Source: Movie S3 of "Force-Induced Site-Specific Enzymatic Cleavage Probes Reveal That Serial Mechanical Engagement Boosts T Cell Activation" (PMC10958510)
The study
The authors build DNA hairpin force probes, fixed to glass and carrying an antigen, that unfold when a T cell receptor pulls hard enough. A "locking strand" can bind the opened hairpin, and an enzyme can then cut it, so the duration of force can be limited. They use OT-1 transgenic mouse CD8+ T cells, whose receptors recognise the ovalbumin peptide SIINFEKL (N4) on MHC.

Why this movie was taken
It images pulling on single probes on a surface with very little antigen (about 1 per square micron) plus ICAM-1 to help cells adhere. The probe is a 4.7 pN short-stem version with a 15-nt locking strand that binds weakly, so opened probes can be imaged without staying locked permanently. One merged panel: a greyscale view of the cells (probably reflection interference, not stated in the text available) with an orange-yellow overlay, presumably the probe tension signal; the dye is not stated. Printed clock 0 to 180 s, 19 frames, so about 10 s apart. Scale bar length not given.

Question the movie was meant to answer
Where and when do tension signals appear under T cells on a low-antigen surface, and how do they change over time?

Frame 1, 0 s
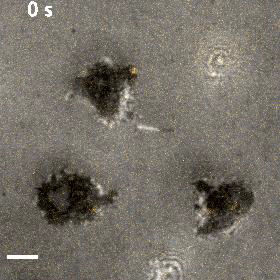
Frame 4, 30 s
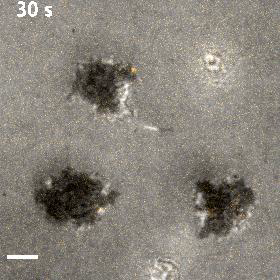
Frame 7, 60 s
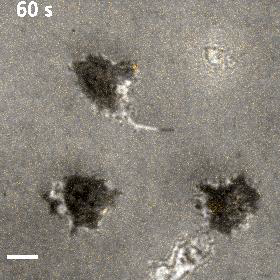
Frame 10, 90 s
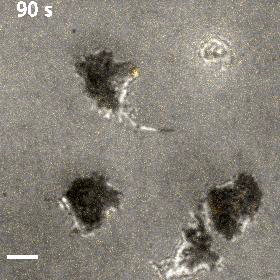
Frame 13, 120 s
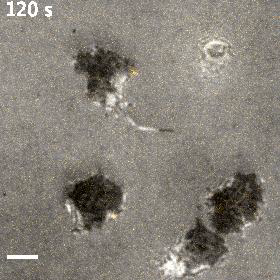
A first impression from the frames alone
The edge tension focus glides in steps smaller than the expected spacing between fixed probes. Seen: one weak-to-bright focus drifts outward in nearly the same direction for most of the movie, keeping pace with the cell edge. By eye it moves a few tenths of a micron per 10 s frame and several microns in total, if the scale bar is 5 µm. Background: probes are fixed to glass at about 1 per square micron, so neighbours average roughly 1 µm apart. Inference: handover between fixed probes should look like jumps of about that size, with the old spot fading in place. A smooth glide with no visible spots left behind fits better with a detached probe or dye carried by the cell, or with locally clustered probes. If carried, the signal reports probe removal or uptake rather than current pulling. Blending of neighbouring opened probes could still smooth the steps.

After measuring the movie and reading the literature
A T cell's force spot travels with it
In one of three attached T cells in one recording, a fluorescent spot meant to mark pulling on a probe fixed to glass travels about 4.5 micrometres with the cell's edge in three minutes without going dark in any frame; whether the cell carries a loosened probe or pulls a series of fixed probes was not settled.

A decisive test could not be run: there is no anchor-strand dye, raw tension channel or ligand-free control. What follows separates the motion, which is seen, from its cause, which is inferred.

In 1 of 3 attached cells, the rounder one, the tension spot was detected in all 19 frames and travelled 4.5 µm in 180 s, with a median step of 0.30 µm. Static marks moved at most one pixel and the signal did not follow RICM brightness. The bar is 5 µm. The spot follows the contact edge in trend (r 0.97) but not step by step (-0.12), and lies outside the dark contact in 18 of 19 frames.

The other cells do not show the same travel clearly. The upper spot wanders 4.4 µm with 0.7 µm net, reproduced in Movie S2, and its track favours plateaus at localisation errors up to 0.1 µm. The third cell's brightest spot shifts, then is lost in some frames.

Small steps do not separate the explanations. Random neighbours at one probe per square micron average 0.5 µm apart, and simulated handover gives steps of the observed order. The round-cell track is smooth or stepped depending on assumed error; its one 0.88 µm jump follows a possible doublet. Its brightness varies 4.5-fold without a single-step loss, which fits several dyes better than one.

Continuity favours carriage: fixed probes at the stated density with 0.5 µm reach stay lit throughout in 0.3% of simulated runs. That rises to 30% with 0.8 µm reach and 57% at 4 probes/µm2 with 0.5 µm reach. Old positions are dark on average, and a residue of one fifth would have shown in that average, but only lags of 40 s or more were tested. Handover with spots fading sooner remains possible.

Loosened material held by the cell is my leading reading, at about 47%. The dye is on the ligand strand and the quencher on the anchor strand, and the paper itself suggests that released antigen is kept by rebinding. Handover is at about 35%.

Figure S15 plots the upper cell's spot as repetitive engagement; its line-scan peak shifts, and I found no comment on movement. Main figures were not opened. The nearest paper, PMC12426984, shows T cells moving force sensors on fluid membranes. What is left is one unproven case on a fixed surface, which bears on reading these movies and not on the paper's activation results.

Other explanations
A. Handover among fixed probes, locally denser than stated or reached over a wider zone, about 35%. For: at 1-4 probes/µm2 simulated runs that stay lit have median steps of 0.18-0.26 µm and maximum steps of 0.67-1.13 µm, close to the observed 0.30 and 0.88; plateaus at 0.05 µm error; possible doublet in frame 8; variable brightness. Against: unlikely at 1/µm2 with 0.5 µm reach; no consistent residue at 40 s or later.

B. Autofluorescent or dye-loaded cell particle unrelated to probes, about 15%. For: a floating cell also shows diffuse orange signal; no ligand-free control. Against: compact spots under all three attached cells.

C. RICM bleed-through, drift or compression artefact as the whole effect, about 3%. Against: brightness-bin control, static marks <=1 px, separate grey panel in Movie S2 for the upper cell.

The first reader's step-size argument fails as a discriminator: random points at 1/µm2 have a mean nearest neighbour of 0.5 µm (established), and simulated handover gives steps of the observed order.

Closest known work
Nearest: PMC12426984 (opened at passages). A DNA origami tension sensor near a T cell edge passes 8 pN and is then moved toward the cell centre. Same: ligand-bound force sensor moved by a T cell. Differs: sensors are mobile in a fluid membrane and carry an always-on dye. What is left as new is only the same kind of travel on a nominally fixed surface, outward with the edge, in 1 cell, with carriage unproven.
PMC10958510 (source, opened at passages): released Cy3B-antigen persists under cells, attributed to rebinding. Differs: enzyme release, bulk intensity, no tracking.
PMC10360067 (opened at passages): internalised signal with the three-stranded hairpin probe, attributed to degradation or disassembly. Differs: HeLa cells, integrin probes.
PMC8096839 (opened at passages): single-molecule TCR force traces up to 71 s; no comparable travel found in those passages.
PMC10147940 (search abstract only): ruptured probes leave fluorescence in cells by design.
PMC3976516: could not be opened; known only by title.

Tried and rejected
RICM leakage and stage drift, rejected. Plateau versus smooth: undecided, depends on assumed localisation error; upper cell leans to plateaus. Step coupling to edge or centroid: none. Residual spots: none consistent at lags >=40 s, with injected positive control, but about 4% of pairs exceed z 2.5 and shorter lags are untested. Two-spot fits: favoured in several frames; colour compression makes them weak. Movie S1 counts in checks failed through a coding error; redone in a check. PMC3976516 unreadable. Handover simulation did not model lock lifetime or clustered probes.

